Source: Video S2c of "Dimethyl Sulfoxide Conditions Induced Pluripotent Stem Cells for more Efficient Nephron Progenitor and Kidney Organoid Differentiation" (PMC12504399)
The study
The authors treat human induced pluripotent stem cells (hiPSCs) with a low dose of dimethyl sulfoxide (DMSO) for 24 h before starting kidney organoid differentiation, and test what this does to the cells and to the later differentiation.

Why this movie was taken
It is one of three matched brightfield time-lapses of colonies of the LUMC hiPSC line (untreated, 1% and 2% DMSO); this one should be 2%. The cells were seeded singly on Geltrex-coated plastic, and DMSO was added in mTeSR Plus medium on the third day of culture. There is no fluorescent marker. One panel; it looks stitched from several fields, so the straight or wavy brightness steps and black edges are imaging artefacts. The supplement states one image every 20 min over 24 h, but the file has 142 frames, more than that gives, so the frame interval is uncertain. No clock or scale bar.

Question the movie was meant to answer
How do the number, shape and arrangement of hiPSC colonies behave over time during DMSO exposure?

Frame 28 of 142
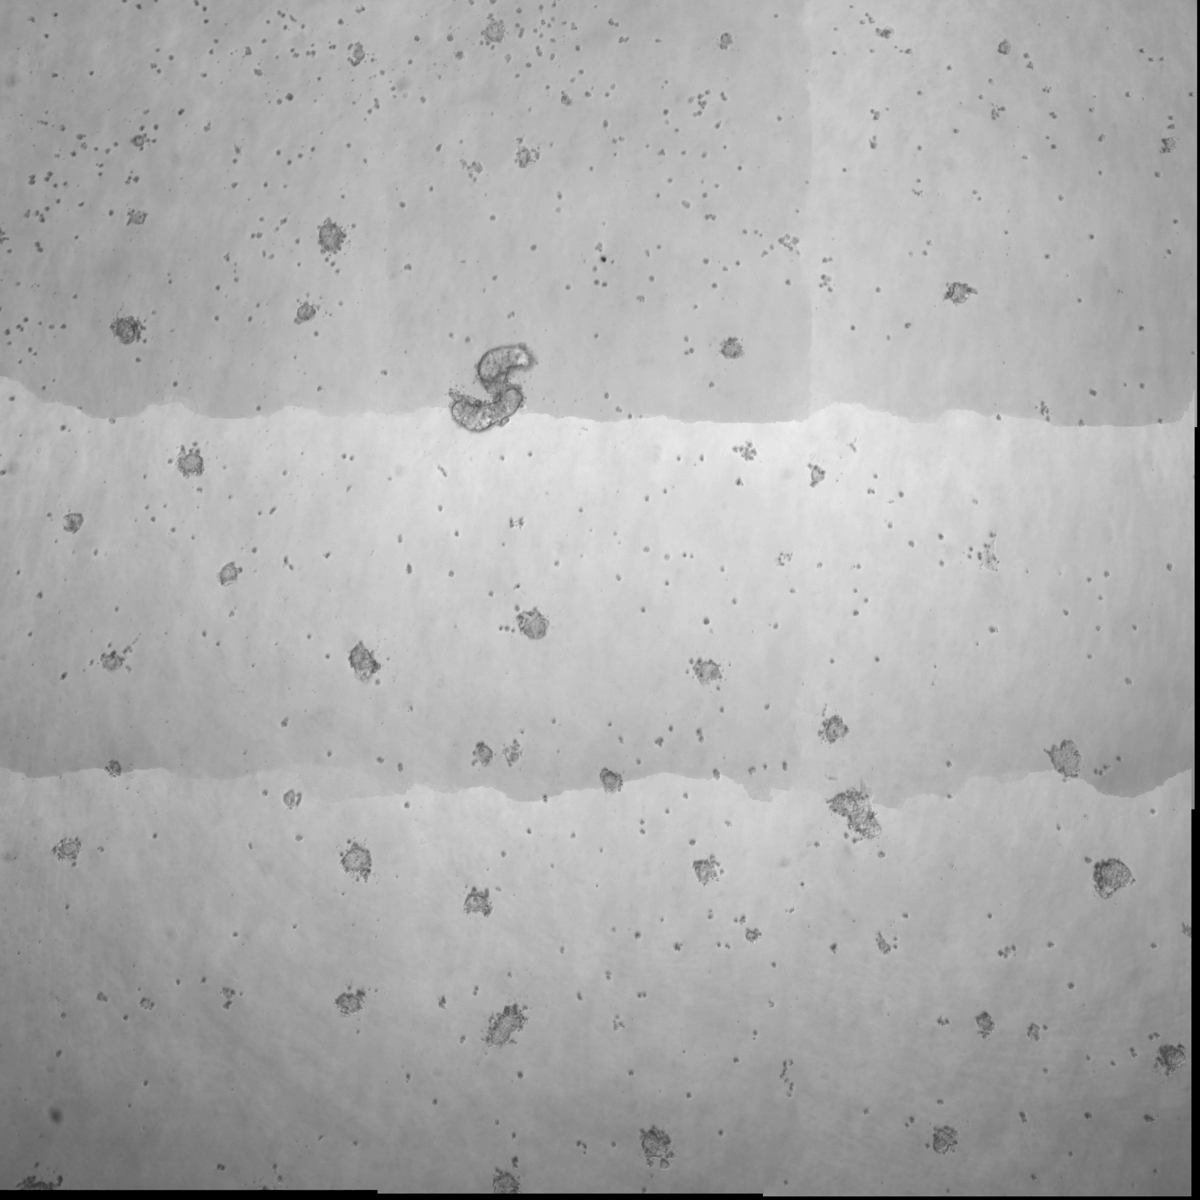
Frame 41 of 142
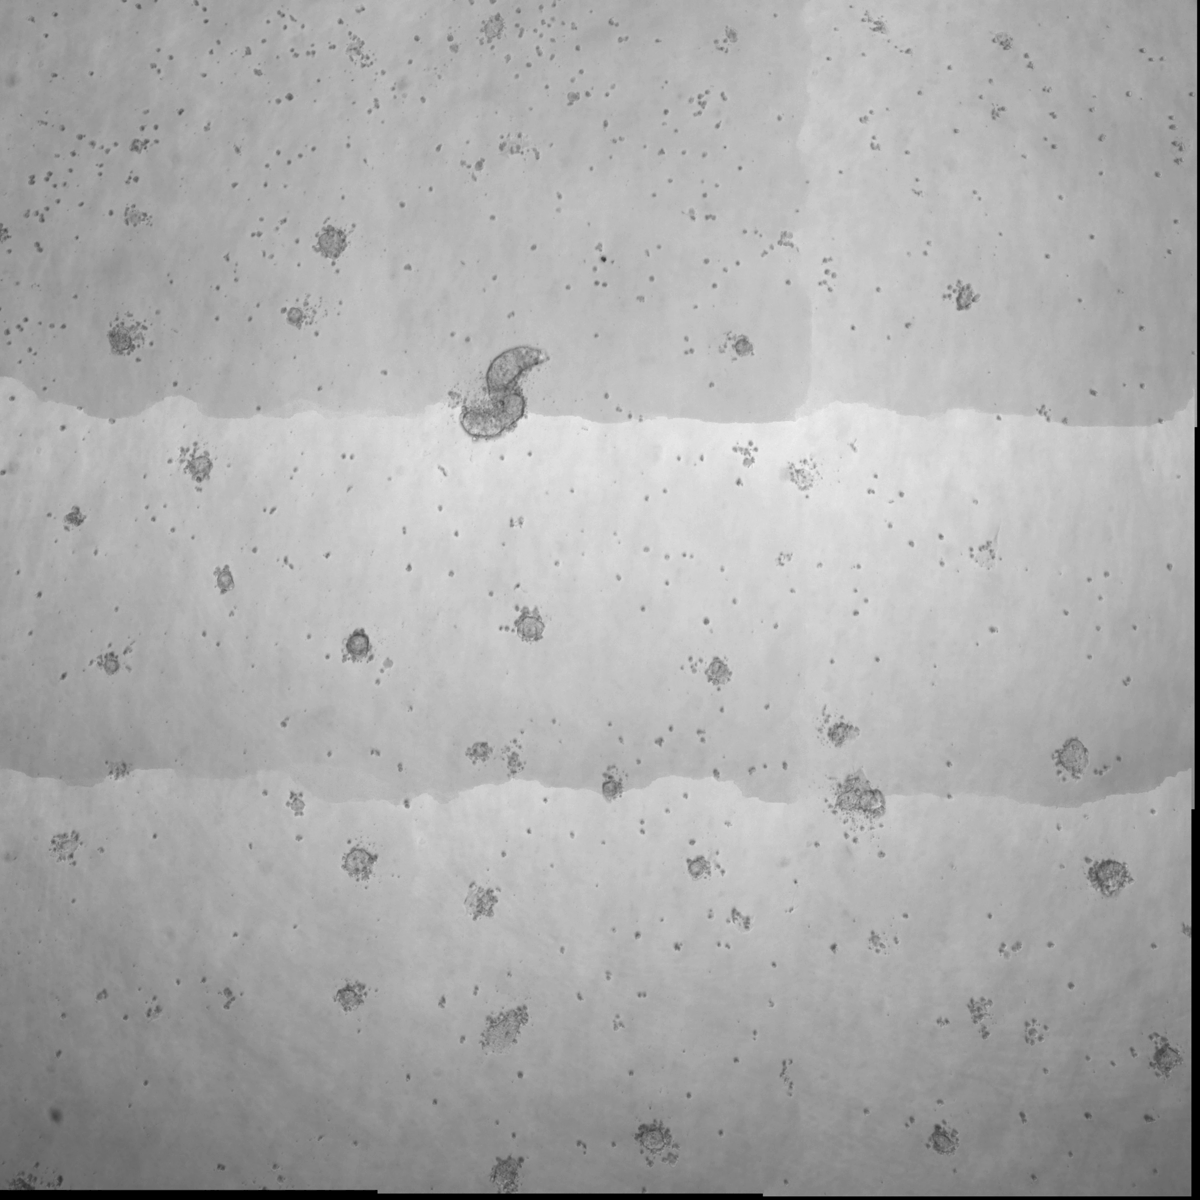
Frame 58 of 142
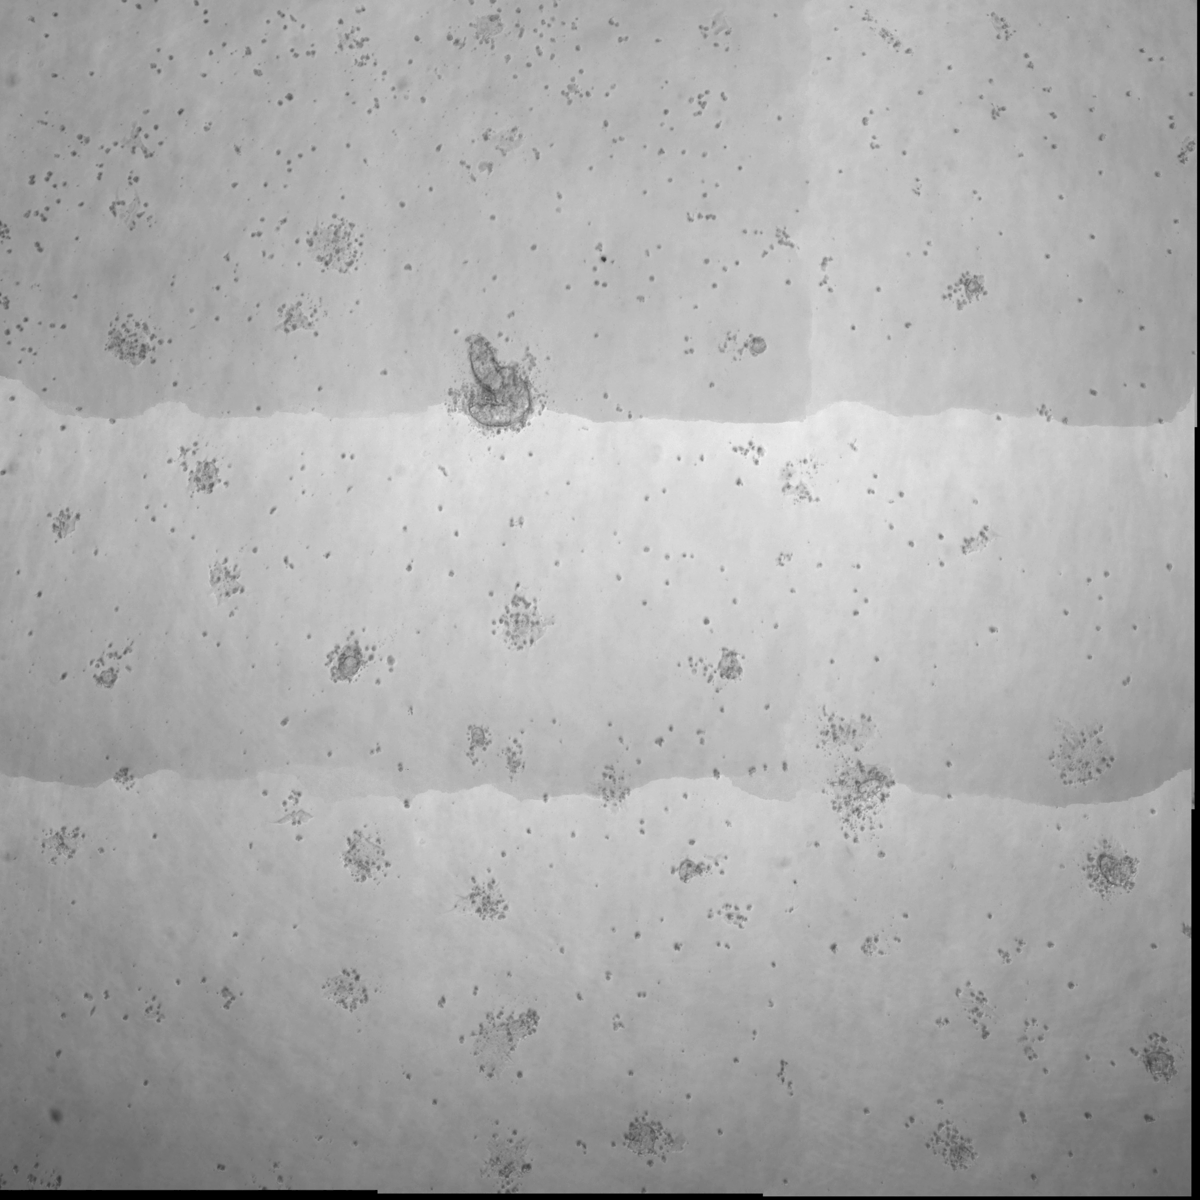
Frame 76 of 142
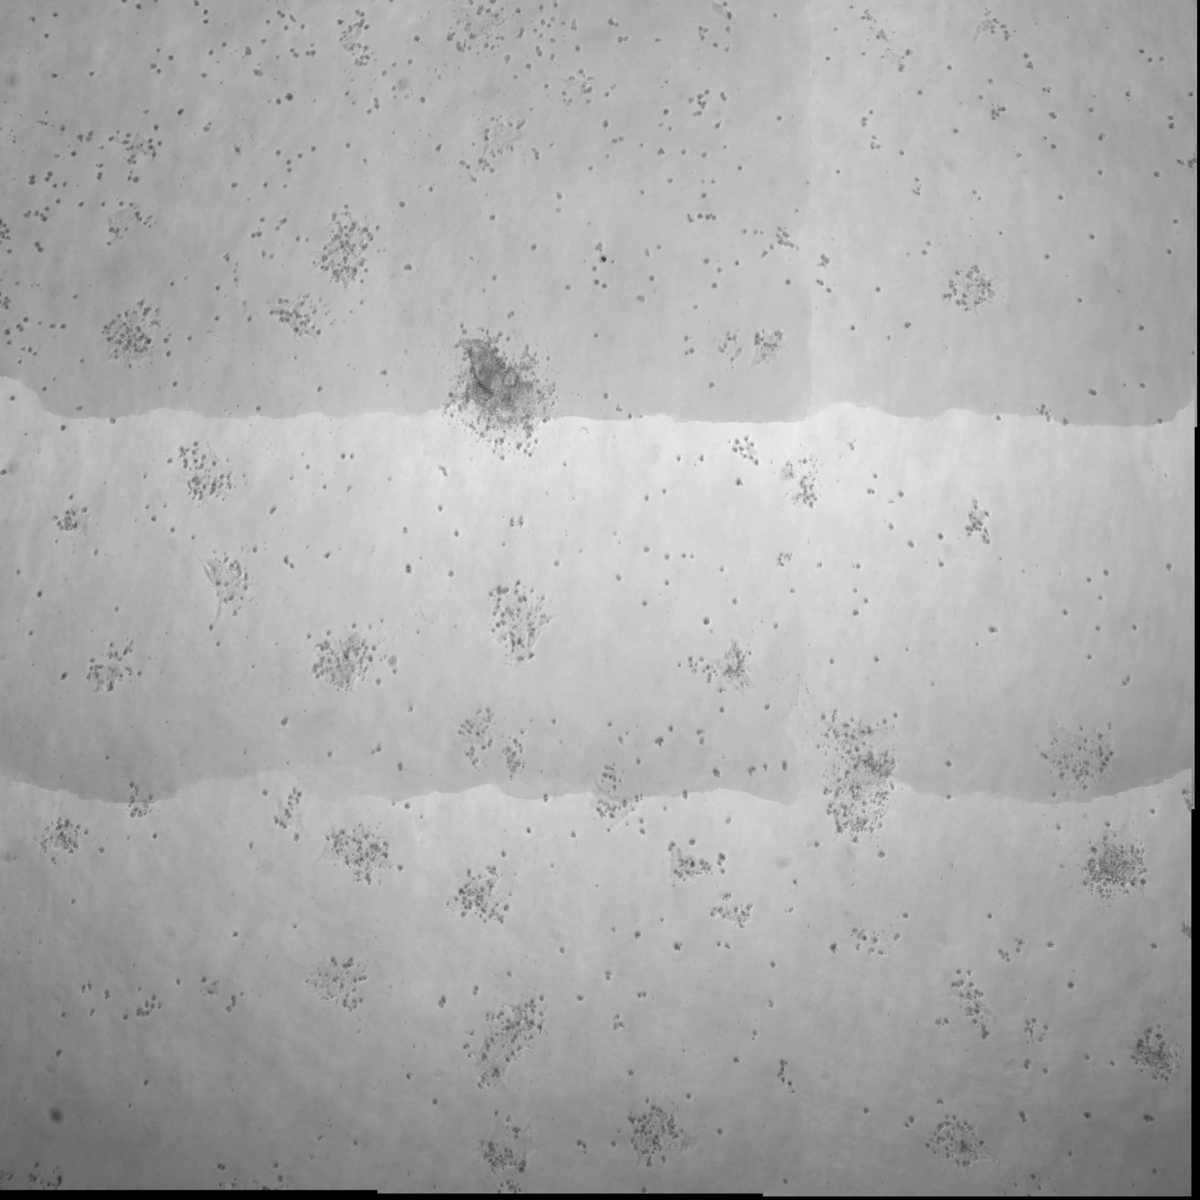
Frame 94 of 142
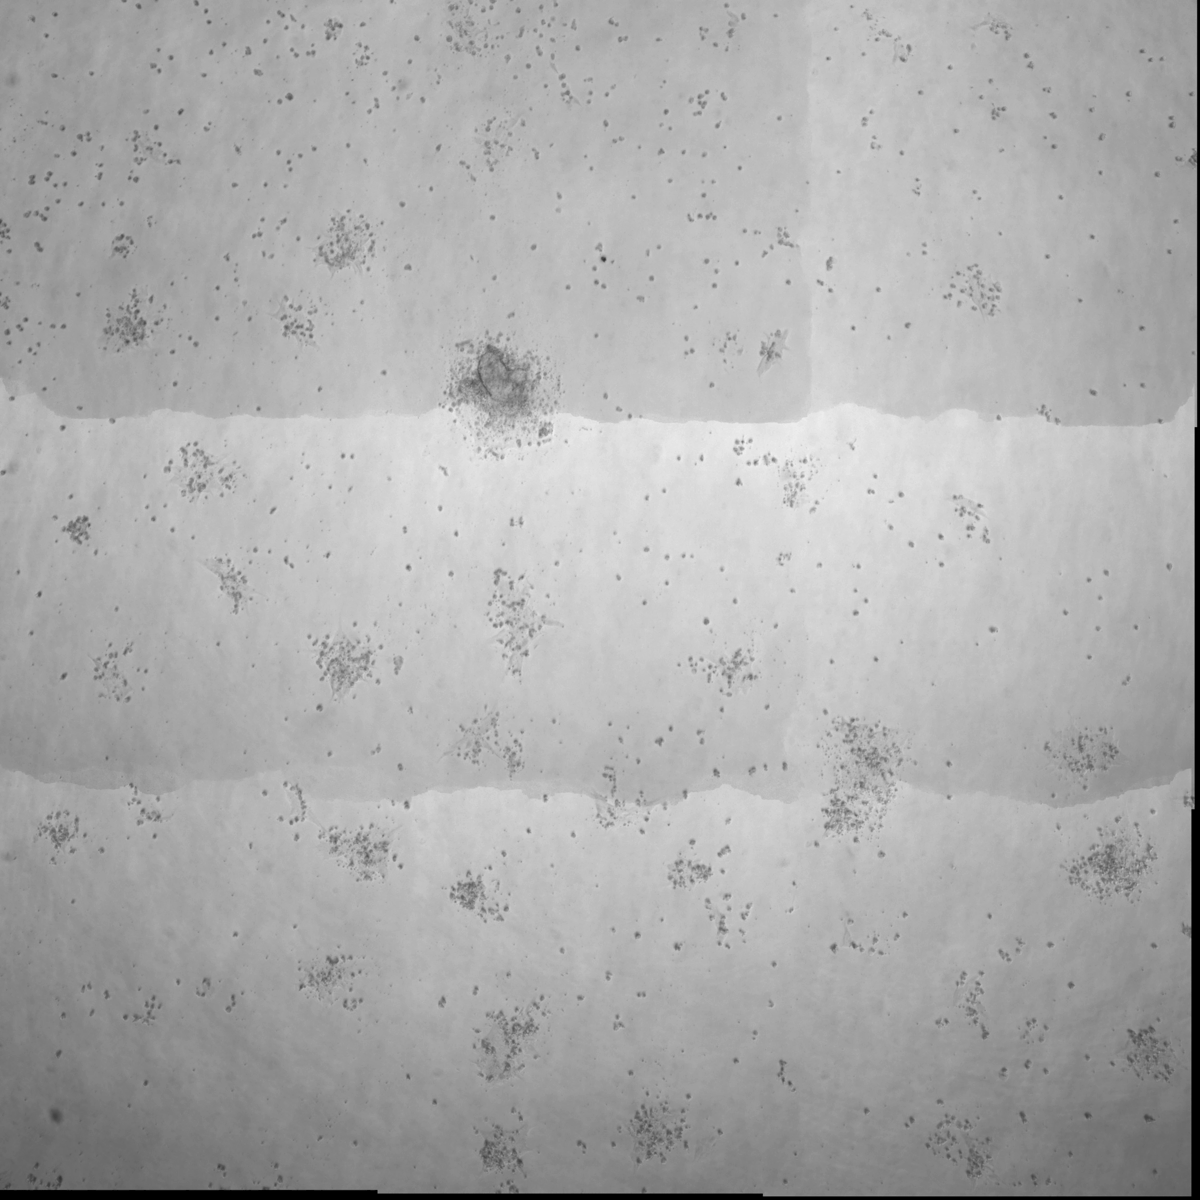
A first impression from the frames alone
Separate colonies turn from contraction to re-spreading within one short window, and the largest follows later. Seen: several well-separated dense balls lose their tight outline and widen between about frames 45 and 57. The largest colony keeps a smooth folded rim until about 58 and opens by about 67. Inference: near-synchrony without contact suggests a shared clock, such as cell adaptation to DMSO, a change in the medium or incubator, or a common recovery time for integrin adhesion. Established knowledge: DMSO enters cells quickly, so a simple osmotic transient should end early; a contracted phase of some 40 frames with a delayed common reversal fits poorly, although the frame interval is unknown. The delay in the folded colony may reflect how few of its cells touch the matrix.

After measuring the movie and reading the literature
Stem-cell colonies contract, then loosen and re-spread
Human stem-cell colonies put into DMSO pull together into tight balls, then shed cells and open out again over several hours; the openings cluster loosely in time rather than happening at one moment, and a similar rebound occurs in the other DMSO-treated wells.

Colonies of human induced pluripotent stem cells in this well (presumed 2% DMSO, by file order) retract from flat sheets to dense balls within about nine frames, stay compact for tens of frames, then open. The first reader saw a real reversal, but the single short window is too strong.

Of 43 objects of at least 800 px, 29 widened by half; 11 of those 29 did so in frames 45-57 (median 42, middle half 34-51). A lower threshold moves the densest window to 21-33, a higher one to 55-67. The onsets are nevertheless more clustered than a uniform spread, so a loose common timing is real. By eye, 11 colonies lost their compact outline at about frames 29-69, and two neighbours differed by about 40 frames. Opening is not one event: rounded bodies leave the rim from about frame 20-36 and the core loosens later, with flat protrusions among them. The one largest folded colony is late, at the end of the distribution. A size trend appears here (rho 0.49-0.61), but not at the lowest threshold, in ESM5 or in the 2% GFP well.

Static debris keeps constant contrast after the first frames, and no large image jump lies in the window.

Presumed untreated colonies flatten early and form no lasting balls. All three other DMSO wells contract and rebound. In the GFP line the footprint falls to about 95, 88 and 70% with rising presumed dose, and 2% stays low until about frame 19 of 36 before returning to 102%. In brightfield, however, the main movie does not open later than ESM5 at the two higher thresholds (p 0.74 and 0.50). Dose may set how deep the contraction is; that it sets how long is shown only in the GFP wells, where a jump at frames 25-26 blurs the onset.

The source already plots the averaged effect: at 2% the perimeter is lowest near 6 h and circularity peaks near 8 h, then both partly reverse; the text read discusses only the 24-h direction. Cell number falls with DMSO, and FAK transcript, integrin beta-5 and protrusions are lower. Blocking FAK in human ES cells gives detachment, blebbing and aggregation, and hiPSC colonies can recover from adhesion block.

I favour adhesion loss and contraction, shedding, then re-spreading of remaining cells. That cause is inferred: nothing here marks adhesion, myosin or death. What is left as new is the per-colony timing, in four DMSO wells without replicates.

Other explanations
1. Tight shared clock or sudden medium/incubator event at 45-57. For: onsets are clustered beyond uniform. Against: 18 of 29 fall outside at x1.5, neighbours differ by about 40 frames, no image jump. About 10%. Loose common timing after dosing is allowed by my explanation.

2. Mostly death and break-up, with little true re-spreading. For: rounded bodies dominate the main movie, cell number falls with DMSO in Fig 1c, apoptosis-gene changes. Against: flat sheets and protrusions appear late; GFP-positive areas widen; LDH rises only modestly with overlapping error bars (Fig 1e). About 20% as the whole account.

3. Size or matrix contact sets the delay. For: rho 0.49-0.61 in the main movie. Against: 0.09 at x1.25, absent in ESM5, rho 0.12, p 0.08 in 2% GFP. Contact area was not measured. About 20% as a real modifier.

4. Focus or stitching artefact. Static debris is constant after the first frames. About 2% for the main movie; GFP onset frames are less safe.

5. Medium change or ROCK-inhibitor history alone. The medium was replaced with inhibitor-free medium a day before DMSO; untreated wells dip little. About 3%.

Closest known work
Nearest: PMC12504399 (source, opened): same cells and movies; the averaged dip and partial rebound is already in Fig 2c-e. Left as new: only per-colony timing, its spread, and shedding before opening.

PMC4983079 (opened, passages): FAK inhibition in hESCs causes detachment, blebbing, aggregation and anoikis. Same kind of contraction and loss; DMSO is only the vehicle, and no rebound in what I read.

PMC5428320 (opened, passages): botulinum hemagglutinin on hiPSC colonies, time-lapse; shrinkage and detachment of part of the colony, then recovery of adhesions and compact form by 72 h. Same adhesion-loss-then-recovery pattern; other trigger, slower, and medium was replaced at 24 h.

Openings only, not opened: PMC6291069 (DMSO and hPSC differentiation through Rb), PMC7584961 (DMSO and mouse ES cells), PMC10165398 (rounding on partial adhesion loss).

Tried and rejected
- Dose-set delay in brightfield: came out against at x1.5 and x2 (p 0.74, 0.50), weakly for at x1.25. Claim narrowed.
- Dense-core loss detector: 10 of 52 (4 of 30 in ESM5) although many visibly open; fails its positive control, negatives unused.
- Texture-radius change point: IQR 44-67 main, 38-61 ESM5, no size relation (rho 0.00, -0.12), x trend -0.30 (p 0.03) in main; includes neighbours, not relied on.
- First segmentation (248 objects) held much static debris; its negative size correlation (-0.39) is not used. Restricted to >=800 px, where some debris groups remain.
- ESM5 onset at x2 is not clustered (4 of 13, p 0.6). ESM5 x trend -0.50 (p 0.01) at x1.25 and y trend -0.59 (p 0.03) at x2.
- The +25% GFP measure also fires in 158 of 206 untreated colonies through growth, so it is not specific by itself.
- ESM4 was compared by eye and by total textured area only; no per-colony onset was measured, since its colonies do not form lasting balls. Its textured area also grows.
- A check lacked the two other brightfield movies; rerun in a check.
- Searches 28-31, 35, 36, 38 returned no paper describing DMSO contraction and re-spreading of hPSC colonies.

